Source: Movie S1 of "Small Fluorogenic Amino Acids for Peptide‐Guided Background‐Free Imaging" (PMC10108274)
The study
The authors make small fluorescent amino acids based on nitrobenzodiazoles, build them into peptides, and test these as probes for fluorescence microscopy, including peptide-PAINT, a super-resolution method that relies on transient binding of a labelled peptide to its target.

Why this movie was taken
It tests a probe on an endogenous protein in brain material. Synaptosomes were prepared from brains of mice gene-edited to express PSD95, a postsynaptic scaffold protein, fused to HaloTag. The field is a small crop around one synaptosome. The signal, shown in grey, should be peptide 15: the PDZ-binding sequence KQTSV with a benzoselenadiazole amino acid at its N-terminus, a dye that emits weakly in water and more strongly in non-polar surroundings. Synaptosomes were also incubated with a SiR-HaloTag ligand to mark PSD95; no separate channel is labelled here. Single panel, 28 by 26 pixels; no clock or scale bar is legible, and the frame interval and peptide 15 concentration are not stated in the text available.

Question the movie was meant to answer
How does the peptide's fluorescence at a single synaptosome behave over time?

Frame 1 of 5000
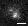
A synaptosome is a pinched-off, resealed nerve terminal that often keeps a piece of postsynaptic membrane with its protein-dense scaffold attached. In that scaffold, PSD95 uses three PDZ domains to grip the C-terminal tails of receptor subunits and their partners, helping to hold receptors opposite the release site. Peptide 15 imitates such a tail: in KQTSV, the final valine fits a hydrophobic pocket and the threonine-serine-valine end lies along the groove. Short ligands like this usually bind PDZ domains with micromolar affinity and leave quickly, so one domain can host many peptides in succession. The benzoselenadiazole should be dim in solution and brighten on reaching a less polar site, so the movie tests whether local emission comes and goes as peptides exchange.

At the start, peptide 15 is already emitting from the synaptosome, most strongly in a compact central patch, with a weaker neighbouring spot and a faint halo above a dim surround. This fits several peptides bound at a PSD95-rich scaffold, but dye in membrane, other PDZ proteins or autofluorescence could also contribute. The patch spans only a few pixels, so its inner shape cannot be read as scaffold structure, and one frame cannot show turnover.

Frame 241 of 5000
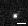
Peptide 15 is probably exchanging at the synaptosome rather than staying attached. The broad halo of frame 1 drops sharply within nine frames, then its remainder fades to background by about frame 55. That gradual tail suits bleaching of dye held in membrane, or of autofluorescence, better than one peptide letting go. During the fade a bright, two-lobed visit appears at frame 28, absent nine frames before and after. Weaker visits follow close to the original neighbouring spot at 118, on the other side of the synaptosome at 163 and 190, and farther out at 100 and 235. Each has left its place nine frames later.

By the current frame a compact, bright signal is back at the original central site. A likely explanation is that fresh peptide arrived from solution, its dye brightening in a less polar pocket, plausibly a PSD95 PDZ domain. The fainter signals could be briefer visits, other sites or out-of-focus peptide.

Steady autofluorescence now explains the central signal poorly, although dye blinking or transient membrane contact remains possible, and brightness alone cannot show whether one peptide or several are bound.

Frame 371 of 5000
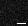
Peptide 15 makes a series of short visits here, and the central binding site is emptied and reoccupied within this interval. The bright signal is steady in place at frames 244 and 253. By 262 only dimmer emission remains, centred less than one spot-width to the side, and the site is near background at 271. The bright hold therefore lasted fewer than about 27 frames, and the dim remnant could be another peptide on a neighbouring site. Weak visits then appear on other sides of the synaptosome at 280 and 289, and at the edge of the crop at 307.

At 361 strong emission returns near the bright site with a second lobe beside it, after darkness there at 352, and both are gone by 370. Two lobes lit together could mean peptides on two parts of one scaffold, or one small group of peptides.

In other work KQTSV stayed on PDZ3 of PSD95 for about 100-200 ms (PMC13489223), so brief holds are expected, but the frame interval here is not stated. The fast return to darkness argues further against a permanent label, though bleaching or blinking could also end each visit.

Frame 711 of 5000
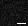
Peptide 15 is busy at the synaptosome, with two episodes in which several sites emit together. At frame 379 a bright spot lies at the original neighbouring site, with a second beside it and a fainter third; nine frames later all are dark. At 505 three patches again light together, brightest on one side of the synaptosome, and all are gone by 514. Weaker visits fill the intervals, including diffuse emission near the centre at 595 and a moderate patch at 667. Almost all are confined to one examined frame, so they lasted fewer than about 18 frames.

The shared timing could be chance at this visit rate, a small peptide cluster arriving, or peptides on neighbouring parts of a scaffold.

A different behaviour appears well outside the centre. A weak spot at 631 is followed by bright emission at the same place at 685, darkness at 694 and bright emission again at 703. Such quick repetition at one point could be a blinking dye on a stuck peptide, or a few binding sites on another particle. At 685 a second bright patch lies on the far side. By the current frame the field is dark.

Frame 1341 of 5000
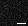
Peptide 15 binds strongly at several places on the synaptosome, with weaker visits between. Bright emission appears at frame 748 on one side and at 964 at nearly the same place, where it is branched and spread out. At 1018 it lies on another side, and at 1135 a compact patch lights up near the centre. Each is dark nine frames before, and by nine frames after it has gone or left only faint light elsewhere, so each lasted fewer than about 18 frames.

The return at 748 and 964 suggests a lasting target away from the first bright site. The 1135 patch lies close to the original neighbouring spot and about one and a half spot-widths from the site bright at 244, so it marks a different part of the synaptosome. PSD95-rich scaffold could reach all these places, but other PDZ proteins or membrane could also hold the peptide.

The site has a quiet stretch of about 110 frames, from 820 to 937, and then becomes active again. Fresh peptide from solution explains this better than one gradually bleaching label. Weaker visits continue, including a tight spot at 1324, until the field is dark at the current frame.

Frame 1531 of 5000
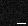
Peptide 15 makes only modest visits to the synaptosome in this interval, but some return to a place already used. A small, tight spot at frame 1351 lies within half a spot-width of where one appeared at 1324, with darkness between. It is also close to the site that was bright at 244. A broader, moderately bright patch appears near the centre at 1441. At 1513 a compact spot lies to one side, with weak emission still beside it at 1522.

Well away from the centre, a patch appears at 1360, and fainter emission follows in the same outer region at 1378, 1396 and 1405, with darkness at 1369 and 1387. It could be a neighbouring particle, a sparse site on the same synaptosome, or a stuck peptide that blinks.

Most of these visits last fewer than 18 frames. Tight spots suit peptide held in focus by a PDZ domain, whereas blurred ones suit membrane contact or defocus. In PAINT generally, repeated binding at one place helps separate a target from background, though an outlying spot can repeat too. No strong burst appears, but usable peptide and reachable sites clearly remain.

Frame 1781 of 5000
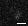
Peptide 15 visits the synaptosome weakly at first, then lights a large part of it at once. After about 90 frames without clear emission, a faint patch appears near the centre at frame 1612 and is gone by 1621, fewer than about 18 frames. At the same moment a separate, brighter spot lies at the edge of the crop, perhaps peptide on a neighbouring particle or stuck to the coverslip. Other weak visits follow, diffuse at 1630 and 1648 and more concentrated at 1693.

At 1774, after about 80 frames without clear emission, light spreads across several spot-widths of the synaptosome. It is brightest close to the site seen at 244 and trails away on one side. By the current frame only a weaker remnant of that bright end is left.

One small dye held in one pocket should not spread so widely, so several peptides were probably present, dye was moving along membrane during the exposure, or peptide passed through slightly out of focus. Compression makes the looped shape unreliable. The bright end fits peptide returning to the same scaffold, but this diffuse signal is weaker evidence for PDZ binding than a compact spot.

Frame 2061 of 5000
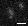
Peptide 15 makes several visits to the synaptosome and then emits from three places at once. The emission of frame 1783 is gone by 1792. A moderate patch appears near the centre at 1837, with emission on one side at 1846 and on another at 1864. At 1954 two small spots light together, a few spot-widths apart. Nearly all these visits are confined to one examined frame, so they are brief, and the centre was not silent before the current event.

At the current frame an elongated patch of moderate brightness lies close to the place that was bright at 1135, with a smaller spot beside it and a third patch well away in the outer region active at 1360. All were dark nine frames earlier. The central patch and its neighbour could be peptides on adjoining parts of one PSD95-rich scaffold, while the distant patch may be another particle.

Independent arrivals can coincide when visits are this frequent, so no shared cause is required, though a small peptide cluster or a focus change remains possible. Such activity shows that sites and usable peptide persist.

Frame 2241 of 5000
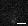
Peptide 15 makes a few weak visits and then one of its strongest so far, on a side of the synaptosome away from the original central site. All three patches of frame 2062 are gone by 2071, so that episode lasted fewer than about 18 frames. Weak, forked emission beside the centre at 2152 is likewise gone by 2161; it is too faint to be read as scaffold shape.

At 2188 a moderate patch appears, and at 2197 a rounded, very bright one lies about one spot-width from it. It has vanished by 2206. This could be several peptides landing together, a small peptide cluster, or one very well-focused peptide held through the exposure; the core is saturated, so brightness cannot count them. The first peptide moving or a second arriving beside it would both fit the offset. Sudden loss of such a bright signal suits a cluster leaving, or one emitter switching off, better than many peptides unbinding independently.

At 2215 dim emission spreads across much of the crop and is gone nine frames later. This is more light than compression noise alone adds, so dye out of focus or spread over membrane is likely. By the current frame only a faint patch remains, away from the centre.

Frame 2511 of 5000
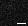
Peptide 15 is held on the synaptosome longer than in almost any visit so far. A compact, very bright patch is present at frames 2359, 2368 and 2377, absent at 2350 and 2386. It therefore spans at least 18 frames and lasted fewer than about 36, unless it emptied and refilled between examined frames. Its centre stays fixed to within a small fraction of a spot-width, which suits held peptide better than dye drifting along membrane. It lies about two spot-widths from the site bright at 244, close to where weaker visits appeared at 163 and 667, so strong binding is not confined to one central point.

One firmly held peptide, several on neighbouring PDZ domains or a small immobile cluster could give this brightness; saturation hides their number. At 2368 weaker spots also light on the far side and are gone by 2377 while the main patch persists, so at least these two signals have separate timing.

Earlier, at 2269, another very bright patch appears in the outer region and is gone by 2278, perhaps on a neighbouring particle. Weaker visits follow, including one near the bright patch's former place at 2503. By the current frame the field is dark.

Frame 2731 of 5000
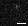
Peptide 15 is at its busiest here, binding strongly at several parts of the synaptosome in about 100 frames. At frame 2602 three separate spots emit, and the brightest persists more weakly in place at 2611. At 2629 a rounded, very bright patch appears close to the central region, absent nine frames either side. Next, emission builds well to one side: faint at 2656, strong and fixed at one place at 2665 and 2674, and gone by 2683. That hold therefore spans at least nine frames and its strong phase lasted fewer than about 27.

As it ends, broad, many-lobed emission covers much of the synaptosome at 2683 and is gone by 2692. A similar but smaller signal appears at 2701. Several peptides on different sites at once would explain their width, as would dye spread in membrane or out of focus.

The fixed, compact signals suit peptides held on a target, but brightness near saturation also allows small clusters. Bunching of so many visits could be chance, or a passing group of peptides could have fed them. Activity then falls, and by the current frame only a dim spot remains on one side.

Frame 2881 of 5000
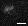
Peptide 15 visits the synaptosome in a run of short bursts after a quieter stretch. The dim spot of frame 2728 is gone by 2737, and apart from faint emission at 2764 and near 2800 the binding sites stay dark through 2845. At 2854 a compact, moderately bright patch lies at the site first seen bright at 244, with weaker emission to one side. Nine frames later a smaller spot lies about one spot-width from it, and at 2872 the field is dark.

At the current frame broad, two-lobed emission occupies the opposite side. The dark moment separates it from the earlier pair, so the two bursts are better read as successive visits than as one signal changing shape.

The compact patch fits peptide held at a PDZ-rich site already used before, and the shift between 2854 and 2863 could be one peptide leaving while another bound nearby. The newer emission is more spread out, suggesting several peptides on neighbouring sites, peptide moving along membrane or defocused dye. A loose peptide cluster passing by could link the bursts, but nothing here shows movement between them.

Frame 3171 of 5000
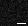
Peptide 15 returns in force to the site where it was bright at frame 244, then binds elsewhere. The two-lobed emission of 2881 is gone by 2890, and apart from faint light near 2935 the sites stay dark through 2980. At 2989 a rounded, very bright patch appears less than a third of a spot-width from the 244 position, and by 2998 it is gone. Reuse of one place after so long fits a lasting target, plausibly PSD95 PDZ domains, though saturation prevents counting peptides.

After weak, scattered emission at 3016, two compact spots light side by side at 3025 and are gone by 3034. The brighter coincides closely with places bright at 1135 and 2062. The spots lie about 1.4 spot-widths apart, beyond the optical resolution limit and too far for PDZ domains of one PSD95 molecule. Published postsynaptic densities are about 100-500 nm across and contain PSD95 clusters of about 130 nm (PMC11697326), so two clusters or two scaffolds are possible, as is a non-PSD95 site.

Weaker visits continue at 3052, 3061, 3088 and 3115 before the field darkens at the current frame.

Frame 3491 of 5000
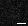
Peptide 15 continues to visit the synaptosome in this interval, but weakly and without a strong burst. At frame 3178 three spots form a diagonal chain across it, the middle one near the site of the brighter spot at 3025; all are gone by 3187. A small spot follows on one side at 3196, and a compact, moderate one appears in the same general region at 3268. Another lies in the outer region at 3304, near where bright emission appeared at 2269. Each is dark nine frames before and after, apart from faint light near the last.

The field is then almost dark for about 100 frames, until two dim patches appear together at 3430, gone by 3439. Later traces at 3448 and 3484 are small and could be noise or contact at the crop's edge.

The three-spot chain could be peptides on separate parts of a scaffold that happened to coincide, a small peptide group, or dye along membrane. Dim, scattered visits fit low occupancy by single peptides. The absence of bright ones could be chance or a falling number of reachable sites, but repeated weak visits show that the peptide is still arriving.

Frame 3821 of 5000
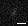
Peptide 15 binds strongly again after the longest near-silence so far, about 150 frames with only faint traces. At frame 3682 a bright, compact spot lies close to the original neighbouring spot, with a curved, weaker patch beside it. Both are absent at 3673 and 3691, so the episode lasted fewer than about 18 frames. A reachable site and usable peptide therefore remain after almost three-quarters of the movie.

A second run begins at 3763, when a compact, moderate spot lights within a third of a spot-width of the place bright at 244. Weaker emission is still near it at 3772, a small spot lies nearby at 3781, and broader emission appears closer to the centre at 3790. By 3799 all is dark. Separate patches then appear on the far side and at the crop's edge at 3808, and only a weak central trace remains near the current frame.

Successive peptides on neighbouring parts of one scaffold would explain such shifting emission. Peptide sliding along membrane would also fit, because the positions are not linked frame by frame. The wait before 3682 fits rare arrivals rather than permanent loss of sites.

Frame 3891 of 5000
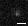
Peptide 15 keeps making short visits to the synaptosome and has probably just bound again beside its centre. The weak central emission near frame 3821 is gone by 3826, and sites there stay near background through 3862. By 3889 a moderately bright patch with a fainter extension to one side has appeared, absent nine frames earlier. It may be one peptide, or a few on neighbouring PDZ domains of the scaffold, arriving from solution. Peptide in membrane would also fit the spread, and its blocky, striped edge comes from compression.

Well away from the centre, a separate emission appears at 3871 and is gone by 3880, with darkness also at 3862, so it lasted fewer than about 18 frames. It could be nonspecific contact or peptide passing through focus, and its distance from the centre makes it a weaker candidate for the same scaffold.

A faint spot near the centre at 3880 is too close to noise to count as binding.

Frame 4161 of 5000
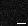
Peptide 15 touches the synaptosome repeatedly at moderate strength, again lighting several places together once. After the patch of frame 3889, emission at 3898 lies about one spot-width nearer the centre, so a second peptide may have bound as the first left, or one moved. Both are gone by 3907. At 3898 a bright spot also sits on the crop's edge, where cut-off emission has appeared before, at 478, 2026 and 3808. It returns weakly at 4033. That repetition suggests a neighbouring particle with its own binding sites.

At 4060, after a dark moment at 4051, three or more separate patches light across the synaptosome; all are gone by 4069. Such coincidences can arise by chance at this visit rate, though a small peptide group or a focus change could also produce one. A two-part patch near the centre at 4105 and a weaker one at 4114 follow, and the field is dark from 4123 through the current frame.

No visit is as bright as those at 2377 or 2989. Since moderate visits continue at a similar pace, this does not show that bleaching of the peptide supply or light damage is ending binding.

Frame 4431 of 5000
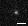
Peptide 15 has probably bound firmly again near the synaptosome's centre, after several weaker visits. A small spot in the outer region at frame 4177 lies where others appeared at 1360 and 3304. At 4204, 4213 and 4222 dim emission occupies three different places in turn. It could be separate peptides, or one loose group crossing the field, but three samples do not make a track. Broad emission follows on one side at 4258, a spot near the central region at 4267, and a weak one there at 4321.

After about 100 frames with only faint traces, a single compact, fairly bright spot appears at the current frame, absent nine frames earlier. Its tight, rounded shape suits peptide held in place and in focus, perhaps by a PDZ domain of PSD95, better than dye spread through membrane. It is about as small as blurring allows, so size cannot tell one peptide from several close together. No other patch lights with it, which makes a shared focus change less likely.

Visits continue almost nine-tenths of the way through the movie, so usable peptide and reachable sites both persist.

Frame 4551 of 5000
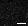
Peptide 15 lets go of the synaptosome's centre quickly, and a run of separate weaker visits follows. The compact spot of the previous note is gone at frame 4438, so with darkness at 4420 it lasted fewer than about 18 frames. Dimmer, elongated emission then appears at 4447, roughly one spot-width away. Because a dark frame lies between, this is better read as a new arrival, or a dye that switched off and on, than as one peptide smoothly sliding along membrane.

At 4456 a moderate, rounded patch lies on the other side of the synaptosome, near places active at 3268 and 4060. Weaker emission follows at 4465, and at the crop's edge and elsewhere at 4474 and 4483. Each is in a new place, so binding probably passed among different sites through separate arrivals, although a loose peptide group moving by could also give a short series like this.

From 4492 through the current frame no clear visit occurs. Such alternation of bursts and silence fits reversible contact with rare arrivals, but cannot separate unbinding from bleaching.

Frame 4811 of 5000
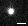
Peptide 15 returns to the synaptosome with a series of visits that ends in one of the brightest of the movie so far. After about 120 dark frames a compact spot appears to one side at frame 4609. On the opposite side a patch lights at 4627, and a tight, bright spot occupies the same place at 4645 after a dark frame. At 4654 emission lies mainly near the site bright at 244, with a weaker trace left close to the 4645 spot. Weaker visits follow at 4690 and 4699.

At 4798, dark nine frames earlier, a bright compact spot lights at the original neighbouring spot. By the current frame it has become very bright and broader, and the total light has roughly tripled. One peptide in one pocket explains such a rise poorly. More peptides may have arrived there, or a small peptide cluster may have landed or come into focus. The rest of the field stays dark, which argues against a shared focus change.

The core is saturated, so its brightness and width cannot count peptides or outline the PSD95 scaffold. Accessible sites and emitting peptide persist to within about 200 frames of the end.

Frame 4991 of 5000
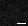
Peptide 15 lets go of the synaptosome or stops emitting soon after its late bright visit, and several more visits follow before the end. The very bright patch is gone by frame 4816; with darkness at 4789, the whole episode lasted fewer than about 27 frames. At 4870 a bright core with diffuse emission around it lies to one side of that position and is gone by 4879. The core could be peptide held briefly, with the haze from dye in membrane or out of focus.

A compact spot follows near the centre at 4915 and a smaller one on the far side at 4924. At 4960 a patch appears where others lit at 4627 and 4645, and at 4969 a weaker one lies on the opposite side. Each lasted fewer than about 18 frames. They may be separate parts of a scaffold, other PDZ proteins or nonspecific contacts.

By the current frame the field is near background, yet visits have continued almost to the end. That favours repeated exchange with solution over a permanent label, though dye blinking and the target's identity remain unresolved.

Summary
Synaptosomes can retain the postsynaptic scaffold, where PSD95's PDZ domains hold the C-terminal tails of receptor subunits and partner proteins. Peptide 15 imitates such a tail. Its dye should be dim in water and brighten at a less polar site, so light should mark contact, and darkness should mark absence, bleaching or a dark dye state.

Peptide 15 emits at frame 1 with a halo that falls sharply, then fades to background by about frame 55. Brief visits continue to the end. Looking at every ninth frame, about three in ten show emission, and the longest near-silence is about 150 frames (3529–3682). Most visits are missing from the same place nine frames later. Strong bursts include frames 244–253, 361, 379, 505, 748, 964, 1018, 1135, 2197, 2359–2377, 2629, 2665–2674, 2989, 3682 and 4798–4807. The longest continuous-looking bright hold, 2359–2377, lasted fewer than about 36 frames. Strong emission is spread over several parts of the synaptosome rather than one centre.

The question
The movie answers this largely. The peptide's fluorescence at one synaptosome is intermittent throughout: short bursts of varying brightness, separated by usually short dark periods. Visits are somewhat more frequent in the first thousand frames and then roughly steady. Strong bursts are unevenly spread, few around 1300–2100 and 3100–3600, but they return. This suits PAINT, with peptide replenished from solution, and argues against a permanent label or steady autofluorescence. In other work KQTSV stayed on PDZ3 for about 100–200 ms (PMC13489223), but the frame interval here is unknown, so the visits cannot be compared with it. The movie cannot separate unbinding from bleaching or blinking, nor show that PSD95 is the target, since no PSD95 signal or blocked control accompanies it.

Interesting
First, the early halo fades over tens of frames and does not return as a steady glow. Bleaching of autofluorescence, or of peptide or dye stored in membrane, would explain this. Confidence is moderate. Imaging synaptosomes without peptide, and pausing illumination to look for recovery, would test it.

Second, several patches sometimes light together, as at 379, 505, 2062, 2602 and 4060. Frames with two or more clear spots are only slightly commoner than independent arrivals predict (17 against about 12), so chance explains much of it. Small peptide clusters may add the rest, and could account for the brightest bursts. Checking aggregation and comparing burst brightness with single peptides, using unsaturated frames, would help.

Third, places are reused: the site bright at 244 lights again at 361, 2989 and 3763, and the neighbouring spot of frame 1 at 379, 3682 and 4798–4807. Yet visits overall are barely more clustered than a smooth scatter over several spot-widths would give. If one spot-width is about a quarter of a micrometre, that spread exceeds one typical postsynaptic density of 100–500 nm (PMC11697326). Separate PSD95 clusters, other PDZ proteins, membrane contact and neighbouring particles are all possible. Confidence is low. Localising every visit against drift-corrected SiR-HaloTag signal, and comparing with excess unlabelled KQTSV or a peptide lacking the terminal valine, would distinguish them.

